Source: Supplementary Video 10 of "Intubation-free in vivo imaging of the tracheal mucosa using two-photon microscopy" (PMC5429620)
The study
The authors built an imaging window that steadies the surgically exposed trachea of a living, anaesthetised, spontaneously breathing mouse from the sides, without a tube inside it, and film the airway mucosa by two-photon microscopy.

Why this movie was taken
It follows inhaled-type particles in a trachea imaged without a tube. Fluorescent 0.5 µm polystyrene beads (yellow) were instilled through the mouth and throat into a UBC-TdTomato mouse, and the trachea was then prepared for imaging. Red is TdTomato, a universal reporter that is especially bright in the tracheal epithelium. Cyan is Evans blue, injected into a tail vein just before filming to show blood vessels. The large panel is the XY view; the right and lower panels are side views through the depth of the tissue (YZ and XZ). Z-stacks are about 40 s apart; the printed clock (hh:mm:ss) runs from 00:00:40 to 01:06:00. Scale bar 150 µm.

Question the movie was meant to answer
What do the instilled beads do in the trachea over about an hour, and where are they relative to the epithelium?

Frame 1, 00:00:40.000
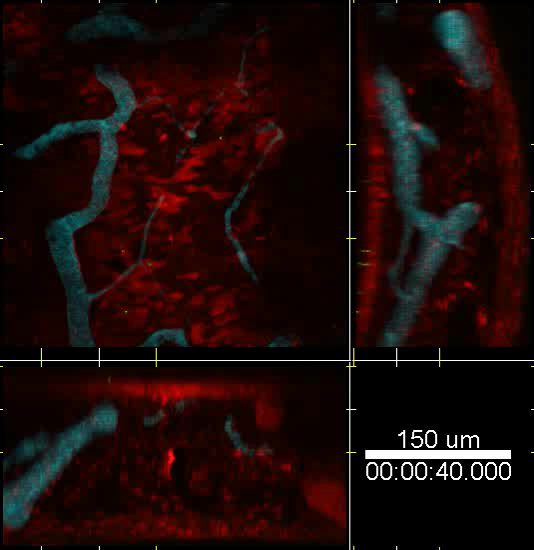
The system is the wall of a living mouse trachea. Its lumen is lined by a ciliated and secretory epithelium. Normally, mucus traps inhaled particles and beating cilia carry them toward the larynx, while the epithelium keeps them out of the tissue, where blood vessels and immune cells lie. The instilled beads, close in size to small bacteria, test whether particles are cleared, lodge on the surface, or enter the wall.

At this first time point, the bright TdTomato band along one face of both side views is probably the epithelium. Evans blue, which binds plasma albumin, fills a broad branching vessel and capillaries beneath it, with no obvious leak around them, so the circulation is perfused and the vessel walls are holding plasma.

Only a few beads are present, as isolated specks. In depth, they lie at or just beyond the outer face of the bright band, away from the vessels, which fits a position on the luminal surface. Their apparent closeness to a capillary from above therefore probably reflects overlap of depths.

One stack cannot reveal motion. In other studies, mouse cilia move particles tens of micrometres per second, fast enough to cross this field between stacks, so any bead that stays put would be escaping normal transport.

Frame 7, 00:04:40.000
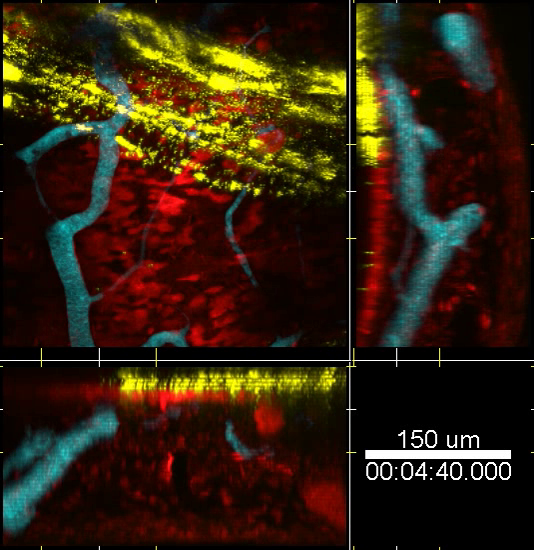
The airway surface is now receiving a dense load of beads from outside the field, probably carried in mucus or airway liquid. The first beads arrive at 02:40. By 03:20 they form an oblique band, and its edge then spreads over more epithelium, roughly 30 µm between stacks. That is just under 1 µm/s, far slower than the roughly 47 µm/s at which cilia move beads over opened mouse trachea (PMC8008965).

Along the front, the edge's slow advance is the beads' own movement: their fine pattern recurs from stack to stack, carried almost straight across the band at 0.7–0.9 µm/s with little motion along it. Beads there are therefore held together, probably by mucus, rather than seeping outward one by one. The rear of the band may be faster: a round clump at 03:20 is replaced at 04:00 by a similar one about 140 µm farther along, or 3.5 µm/s if it is the same. Stacks 40 s apart cannot separate ciliary transport from fluid seeping in or breathing-driven flow.

In both side views, the beads form a layer capping the TdTomato-bright epithelium, with no evident entry into the wall. This strengthens the luminal reading. At least two isolated beads ahead of the band stay put throughout, so they are probably stuck. Evans blue remains within the vessels.

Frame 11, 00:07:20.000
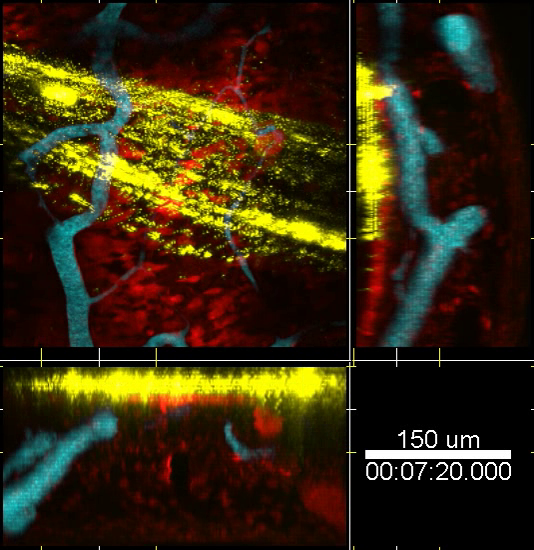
The bead load now behaves like a shearing raft sliding across the epithelium rather than a liquid seeping outward. Its rear edge has entered the field, while the leading edge advances at roughly 0.4 µm/s, slower than before. In the leading half, the bead pattern is carried bodily and obliquely at 0.5–0.7 µm/s, then at only about 0.25 µm/s by 07:20. The rear lane seems much faster: the large clump at 06:40 leaves no counterpart nearby at 07:20, but a similar one lies about 165 µm farther along the band, or 4 µm/s if it is the same. Mucus strands that hold their own beads but slip past one another would explain this, with cilia the probable drive.

The epithelium behind the raft keeps only scattered beads, so most pass over without sticking. The isolated beads ahead of it still stay put.

The layer still caps the TdTomato-bright epithelium. One clump's signal reaches toward a vessel in side view, but glare or a thick aggregate could cause that, so it does not establish entry. The upper vessel brightens, but this began before the beads reached it, while the wall was shifting and the upper epithelium was coming into view, so it does not show restored flow.

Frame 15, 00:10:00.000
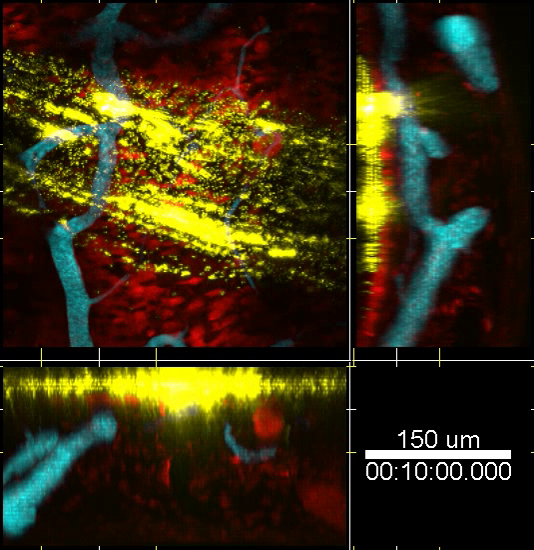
The bead raft is slowing and becoming clumpier over the epithelium. Its leading half creeps mainly sideways at about 0.2 µm/s, so the leading edge gains only 20–30 µm in 160 s, while the trailing edge shifts little and the sheet spreads slightly rather than moving on as a unit.

The rear lane slows most. Two large aggregates lie well inside the field at 08:40 but are absent at 08:00, which implies more than 3 µm/s if they came along the band. By 09:20–10:00, beads and clumps in that lane move toward and over the large vessel at only about 1 µm/s or less, and persist between stacks. Short rows have partly broken into separate dots, which fits slower movement during each scan. Viscous mucus, overloading or weaker ciliary beating could be responsible; cilia are not visible here.

Signal reaching past a vessel in side view goes when a clump leaves and returns beneath another, supporting glare over entry. Evans blue shows no evident leak.

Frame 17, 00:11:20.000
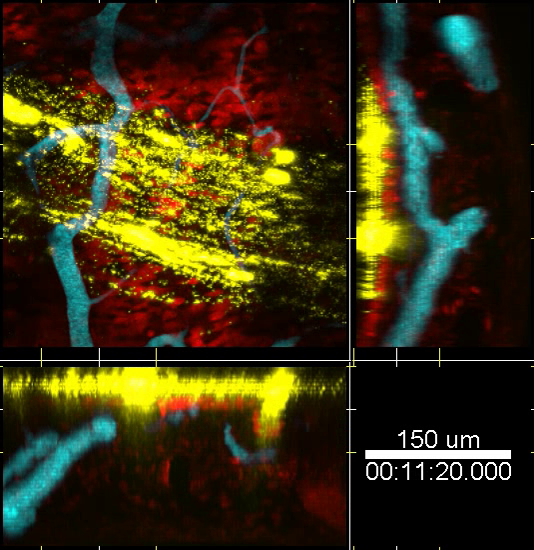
The bead-laden layer is again travelling over the epithelium as a cohesive but shearing sheet, so its earlier slowing was temporary. Beads and clumps in the rear lanes speed up together, from about 0.7–1.1 to 1.1–1.6 µm/s. The brightest aggregate leaves the large vessel's surface projection at about 0.9–1.5 µm/s, and a new pair enters and moves toward that vessel at about 1.5 µm/s, keeping its spacing. The leading strand differs in direction as well as speed: its body drifts mainly sideways at 0.3–0.45 µm/s, while its upstream tip is drawn along at about 0.6 µm/s. A single uniform flow therefore does not explain the motion. Mucus probably holds neighbouring beads together while allowing strands to slip past one another; cilia could drive this, but airflow or fluid drainage remain possible.

The trailing edge uncovers epithelium and a capillary loop with few beads left, again suggesting little sticking.

The deep signal beneath the pair travels with it and the older streak disappears with its clump, favouring glare over tissue entry.

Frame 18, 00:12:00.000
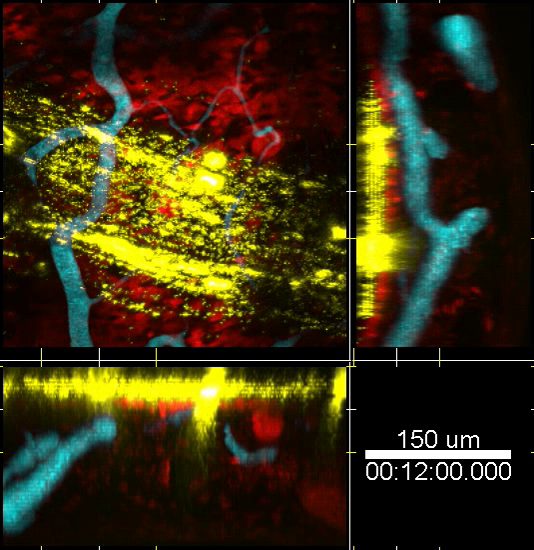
The sheared, mucus-like bead sheet keeps moving over the epithelium, and the shear now has a consistent pattern. The paired aggregates travel about 70 µm in 40 s (roughly 1.8 µm/s) with their spacing nearly unchanged, while the tip of the dense leading strand advances about 25 µm (0.6 µm/s), as in the last interval. Neighbouring strands therefore seem to be carried at different rates, probably because the denser strand is more viscous, more strongly anchored or less well driven by cilia. Another clump enters behind them, so beads are still being supplied.

As the trailing edge moves off, it exposes a rounded TdTomato-bright body, about 30 µm across, beside a capillary loop. Its identity is unclear; a small gland or cell cluster is possible. Bead signal reached its depth when the pair lay above, but is now gone there and reappears beneath the pair's new position. That strongly supports glare rather than beads entering the wall. Evans blue still shows no evident leak.

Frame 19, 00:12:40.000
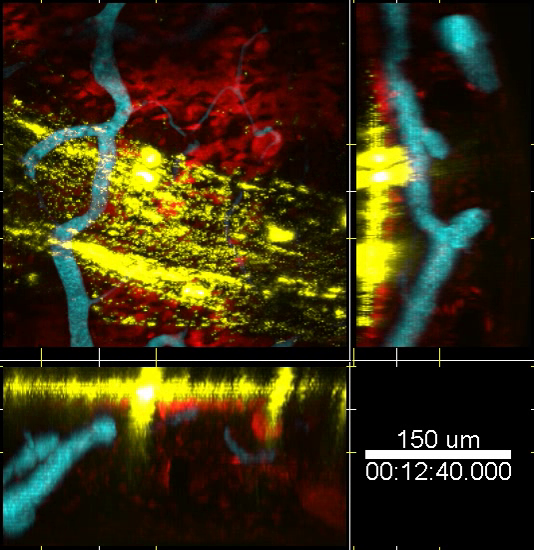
The mucus-like sheet keeps carrying its cargo across the epithelium with little loss of cohesion. The pair travels another 65–70 µm (about 1.7 µm/s) with nearly the same spacing, and the clump behind follows at about 1.5 µm/s. The dense strand's bright clump covers only about 24 µm (0.6 µm/s), so the shear between strands persists. Steady, matched speeds fit continuous drive, probably by cilia against viscous mucus, though drainage could look similar.

In side view, the signal columns beneath the moving clumps lean. If the stack was scanned depth by depth, that is what slow, continuous movement during scanning would produce, rather than sudden jumps. The newer column overlaps the rounded TdTomato-bright body only in projection; from above, the two are well apart, so the beads are not entering it.

The trailing edge withdraws roughly 20 µm, leaving more epithelium nearly bead-free, while another clump enters behind.

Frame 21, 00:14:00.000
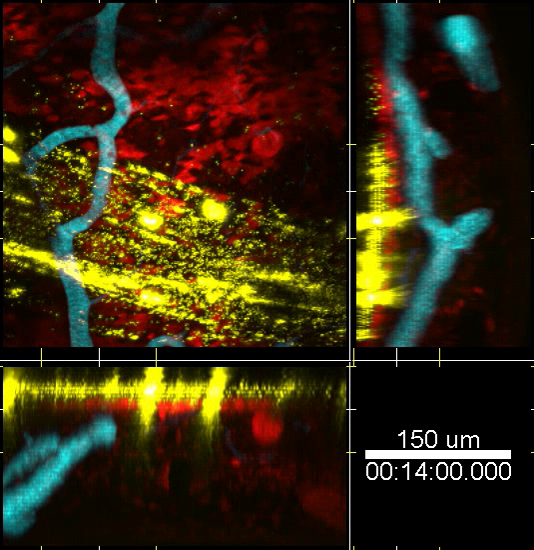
The beads continue to clear across the epithelium at a steady but sheared pace. Four aggregates form a train: the leading pair passes over the large vessel and reaches the edge of the field, while the two behind cover about 65–70 µm per stack. All move at roughly 1.6–1.8 µm/s and keep their order and approximate spacing. The bright clump in the dense strand still advances only about 23 µm per stack (0.6 µm/s). Such stable differences suggest a lasting local cause, such as thicker mucus or weaker ciliary drive under the strand.

The strand's front now stretches across the vessel while its rear splits into finer strands, so shear may be drawing it out. The trailing edge withdraws another 20–25 µm or so, leaving scattered beads behind.

The rounded TdTomato-bright body is whole and clear of bead signal now that the clumps have moved on, again favouring surface transport over uptake. Evans blue fades within 80 s from the arched capillary off the large vessel, the loop and the upper branches, although the large vessel keeps its depth and nearby TdTomato does not dim. Falling plasma supply to these capillaries is therefore more likely than a shift in depth. Evans blue shows no evident leak.

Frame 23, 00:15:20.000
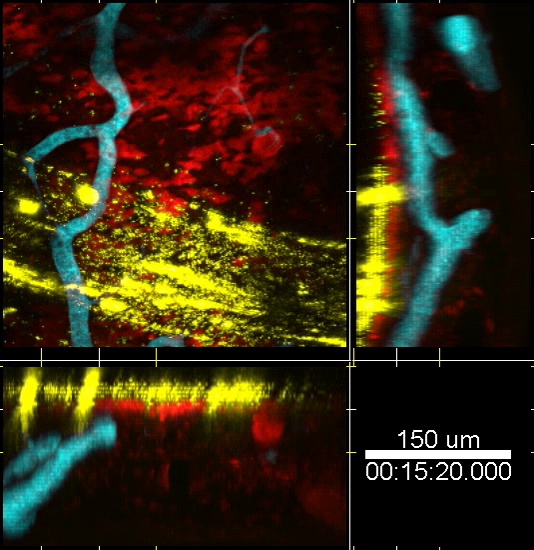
The sheared bead sheet keeps crossing the epithelium, still slowly and smoothly. The two following aggregates travel about 130 µm in 80 s (1.6 µm/s), equally in both intervals and with nearly unchanged spacing, and now reach the large vessel's projection. A looser patch behind them enters and advances at about 1.4 µm/s. A clump beside the dense strand manages only about 0.5 µm/s and heads on a slightly diverging course, so direction as well as speed differs across the sheet. The strand itself is thinning over the vessel and fraying into finer strands behind, as expected if viscous mucus is being drawn out, although no mucus is labelled.

The trailing edge withdraws another 25–30 µm, leaving few beads behind, and the layer still caps the epithelium.

A fine capillary reappears near the rounded body, while the arched capillary stays nearly empty of dye. The large vessel keeps its depth, so intermittent plasma filling of individual branches fits.

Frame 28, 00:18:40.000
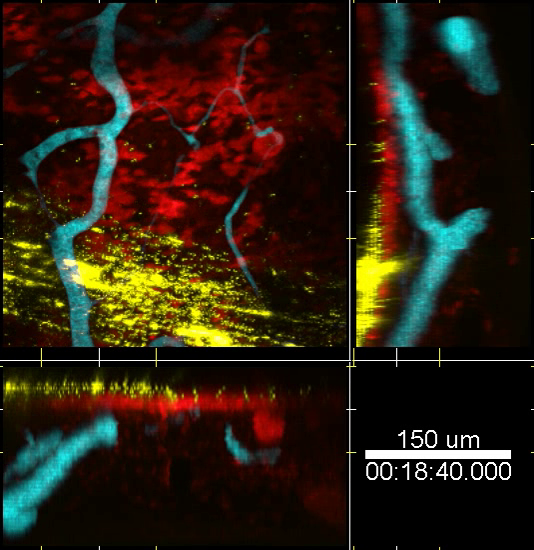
The epithelium keeps losing its bead load: the trailing edge of the mucus-like sheet withdraws another 45–50 µm and leaves only sparse beads above a continuous TdTomato-bright layer. Shear persists. A new aggregate crosses at about 1.6–1.9 µm/s, while the slow clump, on a path roughly 35–45 µm away, keeps to 0.6 µm/s until it leaves. The looser patch stretches into streaks, so cohesion varies within the sheet. Signal again reaches deep only beneath the large clump, as glare would.

The clearest change is in the microcirculation. Evans blue first marks a short stub on the large vessel, then extends through an arched capillary, joins the loop by 18:00, and finally fills branches below and beyond the rounded body. This ordered spread, with the large vessel at unchanged depth, is refilling of capillaries that had lost their dye. Its apparent advance, micrometres per second or less, is far below usual capillary flow, so resistance probably eased stepwise, perhaps as a plug or upstream constriction released.

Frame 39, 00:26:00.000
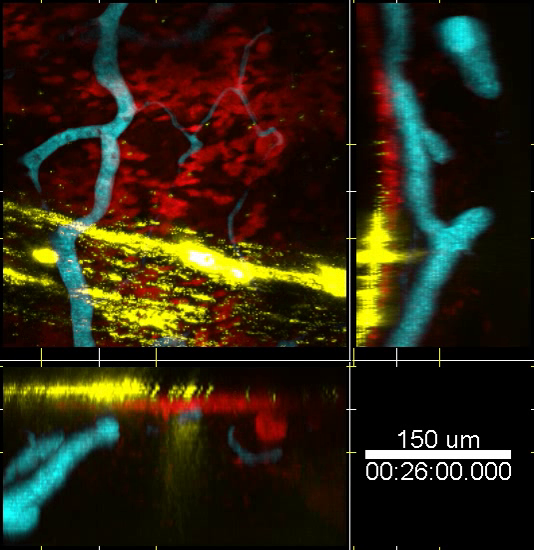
The airway receives a second wave of beads, so the thinning was a lull. By 22:00 bead cover in the field has fallen to about a fifth of its peak. From 23:20 fresh beads form a narrow strand along the sheet's edge, and by 26:00 it is a thick cable with very bright clumps. The edge stops withdrawing and shifts back by about 30 µm. Mucus probably bundles the beads, with supply arriving in pulses from upstream. One clump followed through each stack from 24:40 to 26:00 moves along the band at about 1.4 µm/s, similar to earlier traffic.

The bead layer still caps the epithelium. The diffuse column deep in the wall appears only with the brightest clumps, so it is most likely glare, not entry.

The capillary below the rounded body fades by 22:00, refills by 24:40 and fades again, while the arched vessel stays filled. Intermittent perfusion now fits better than one lasting release, without evident Evans blue leak.

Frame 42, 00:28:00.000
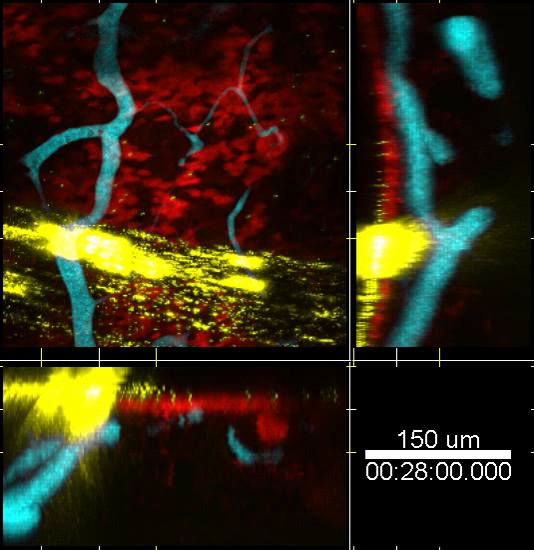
The second wave is now clearing as aggregates within the mucus-like cable. The large clump seen at 26:40 travels roughly 95 µm per stack (about 2.3 µm/s) and reaches the large vessel's projection by 28:00; two smaller clumps behind it keep pace. This is faster than the 1.4–1.9 µm/s of the preceding clumps, although the first wave's earliest clumps probably moved faster still. Behind the large clump the cable breaks into thin rows, while the rest of the sheet loses beads and exposes epithelium. Supply is therefore uneven, and clumping has not stalled transport, which weakens heavy loading alone as the reason for the earlier slow strand. Ciliary drive remains probable.

Bead signal seems to pierce the epithelium down to the vessel, but it also spreads toward the lumen and follows the clumps. At 27:20 an intact TdTomato layer reappears where a clump had masked it, again favouring glare over entry.

The capillary below the rounded body, faint through 27:20, refills by 28:00 at unchanged depth. Its upper part was never under beads in this interval, so unmasking cannot explain this; intermittent perfusion continues, without evident Evans blue leak.

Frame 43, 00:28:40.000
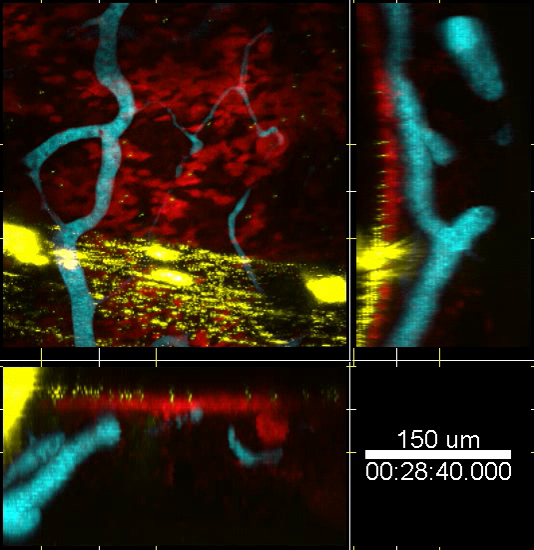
The airway surface keeps carrying the second wave away as separate aggregates. The large clump's main body slides past the large vessel toward the edge of the field at roughly 2 µm/s. Its tail, now over that vessel, has come apart from the body, so the cable is still fragmenting. The two smaller clumps travel about 75–85 µm (around 2 µm/s) and stay side by side, and another clump enters behind, so supply continues in pulses. Dispersed beads beside them move just as fast, so clumps and single beads share one drive, probably ciliary, through a common strand of mucus. Deeper into the sheet, away from its trailing edge, the beads make only about 1.1 µm/s, so the layer still shears.

Where the clump masked the wall, the TdTomato-bright layer is continuous again, with single beads on its luminal face and an unchanged vessel beneath. The deep signal has left with the clump, as glare would. Beside the band, several isolated beads hold position, so a few remain stuck.

The capillary below the rounded body stays filled; its longer lower course was probably just uncovered. No Evans blue leak is evident.

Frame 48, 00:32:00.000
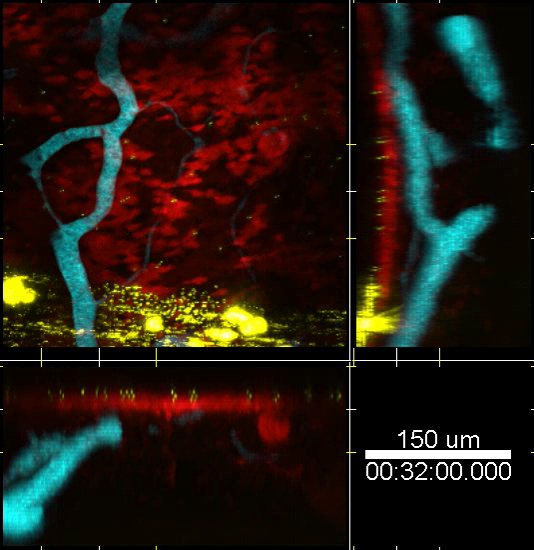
The mucus-like sheet keeps clearing beads, but its transport slows near the end. The large clump entering at 28:40 crosses most of the field intact at about 1.6–1.9 µm/s. Between 31:20 and 32:00, this clump, the smaller ones following it and the dispersed beads between them all drop to about 1 µm/s, and nearby streaks break up into dots. Because clumps of different size and single beads slow together, their shared drive probably weakened, or the mucus carrying them met more resistance, rather than one clump snagging.

The trailing edge withdraws about 45–50 µm, leaving a few beads at fixed points on the luminal face of an intact TdTomato-bright layer. Deep bead signal follows the clumps, again as glare.

Capillary filling is shifting. Evans blue fades from the loop and from the vessels at and below the rounded body, while a deeper vessel fills out. With the epithelium and body at unchanged depth, redistributed perfusion is plausible; nothing here ties it to the mucus slowing. No Evans blue leak is evident.

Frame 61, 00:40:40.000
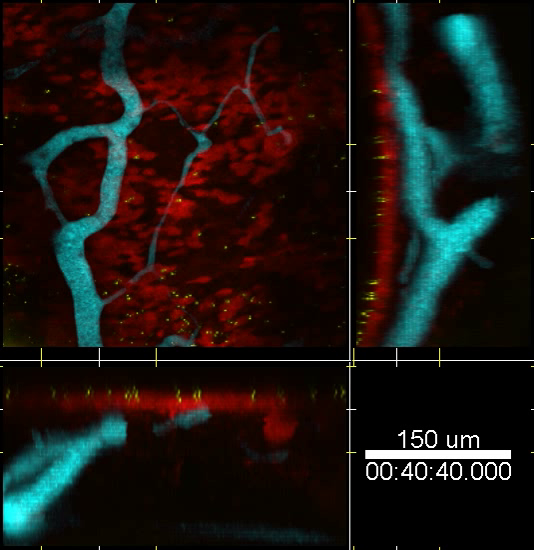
The epithelium in this field has now lost nearly all of its mobile bead load, though the sheet also drifted sideways out of view, so some may persist next door. Clumps kept crossing at about 0.7–1.0 µm/s, so the slowdown at the end of the last interval was sustained. The last large aggregate passes the vessel and is gone by 40:40, with no visible resupply. Several dozen isolated beads remain, many at fixed sites on the luminal face of an intact TdTomato-bright layer, probably stuck to cells or residual mucus. The deep bead signal left with the last clump, further strengthening the case for glare over entry.

The capillary network flickers on its own schedule. Evans blue fills the upper branches toward the rounded body at 34:40, fades, then by 40:40 fills a continuous path from the arch to the large vessel's lower side branch. Most of this path was bead-free throughout, which supports intermittent perfusion, perhaps through changing arteriolar tone or transient plugging. No leak is evident.

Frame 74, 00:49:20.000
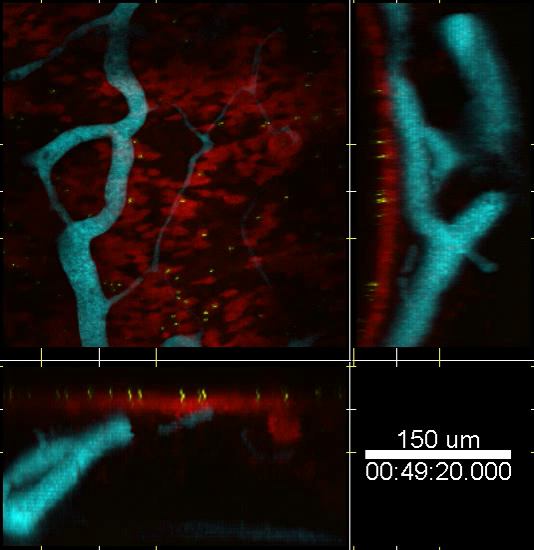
The epithelium is now in a late, slow phase of clearance. The beads near the side branch of the large vessel fall by roughly half, mostly by about 44:00, with no new clumps arriving. Some residual beads I grouped with the stuck ones were therefore still removable, perhaps in the last thin mucus. Others keep their places over the same TdTomato-bright cells for more than eight minutes, so local ciliary flow is not dislodging them. All remain along the luminal side of an intact epithelial layer, with no evident entry into the wall.

With almost no beads overhead, the capillary below the rounded body fills with Evans blue from its upper part at 42:00, is well filled by 42:40–44:40, then fades by 49:20. The upper branches also dim, while the large vessels stay bright, so loss of circulating dye seems unlikely.

From about 46:00 a dye-free gap forms where the arched capillary leaves the large vessel. By 49:20 it lies roughly 15 µm into the arch, with dye on both sides. A slow plug, such as a leukocyte or packed red cells, could exclude plasma like this, although no TdTomato-bright cell is resolved in it. Intermittent local perfusion is independent of bead traffic, and no leak is evident.

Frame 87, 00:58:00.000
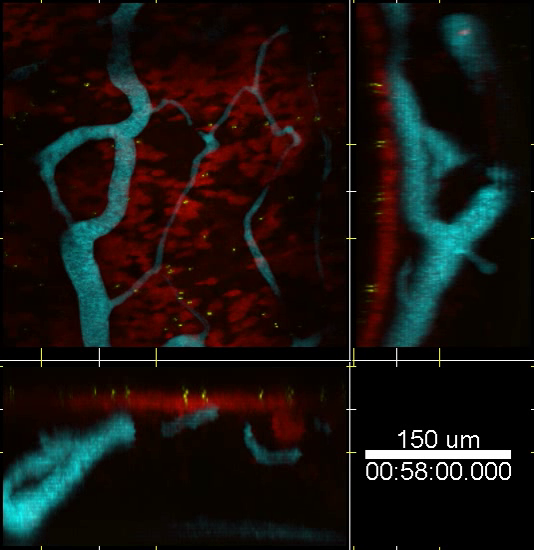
Blood flow, rather than bead transport, now changes most. The dye-free gap in the arched capillary slides steadily away from the large vessel, covering about 40 µm in these nearly nine minutes (roughly 5 µm/min) and shortening as dye fills in behind it. That is much too slow for free capillary flow and would suit a crawling leukocyte or a slowly pushed plug, but its content is not identified. Even so, Evans blue fills the upper branches and loop beyond it by 54:00, so they are probably supplied from another route, such as the branch joining the arch to the large vessel's lower side branch. By 55:20 dye fills the capillary below the rounded body and a fine vessel beyond it.

Meanwhile, the large vessel's upper side branch fades by 58:00, and a deeper vessel loses most of its signal after 56:40. This suggests redistributed flow, perhaps from altered vessel tone or plugging, although a small deformation of the wall could contribute to the deep loss. A TdTomato-bright spot in the remaining deep stub could be a blood cell, but one stack cannot show that it blocks flow.

Most residual beads keep their places relative to the epithelial cells and shift only about 4 µm with the tissue, so they are probably attached. A few near the lower side branch disappear. The beads stay on the luminal face, with no evident entry or dye leak.

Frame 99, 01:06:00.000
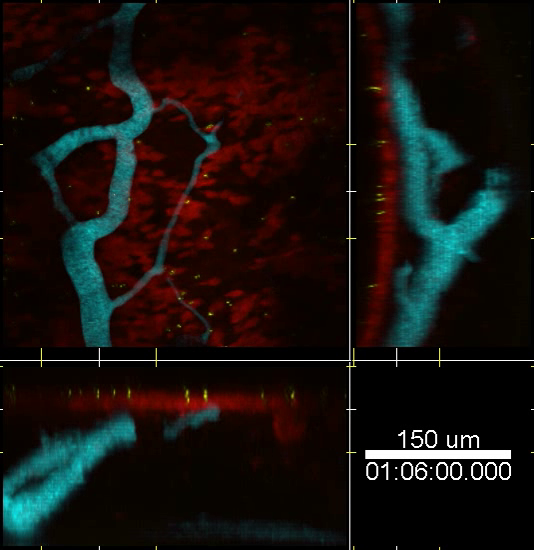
The epithelium ends the hour with its main bead traffic cleared and a sparse residue left. No new clumps arrive, and many beads keep their places over the same cells through these eight minutes, though a few near the lower side branch differ in position. In side view they still lie on the luminal face of the TdTomato-bright layer, with no evident entry into the wall. They probably adhere to cells or residual mucus.

The gap in the arched capillary reaches its far junction by about 01:00:00. From 01:00:40 a new gap opens in the branch leading from that junction toward the loop and creeps along it, so the same plug may have passed on. The loop, upper branches and the capillary below the rounded body dim around 01:02:00, recover by 01:03:20, and lose nearly all their dye together by 01:04:40, while the arch and the branch to the lower side vessel stay filled. The rounded body and nearby epithelium dim by only about a tenth, so changing optical access cannot explain the loss; interrupted supply to this part of the network is likely, and its timing fits obstruction of the branch without proving it.

The deeper vessel stays almost empty, with the TdTomato-bright spot still in its stub. Evans blue shows no evident leak.

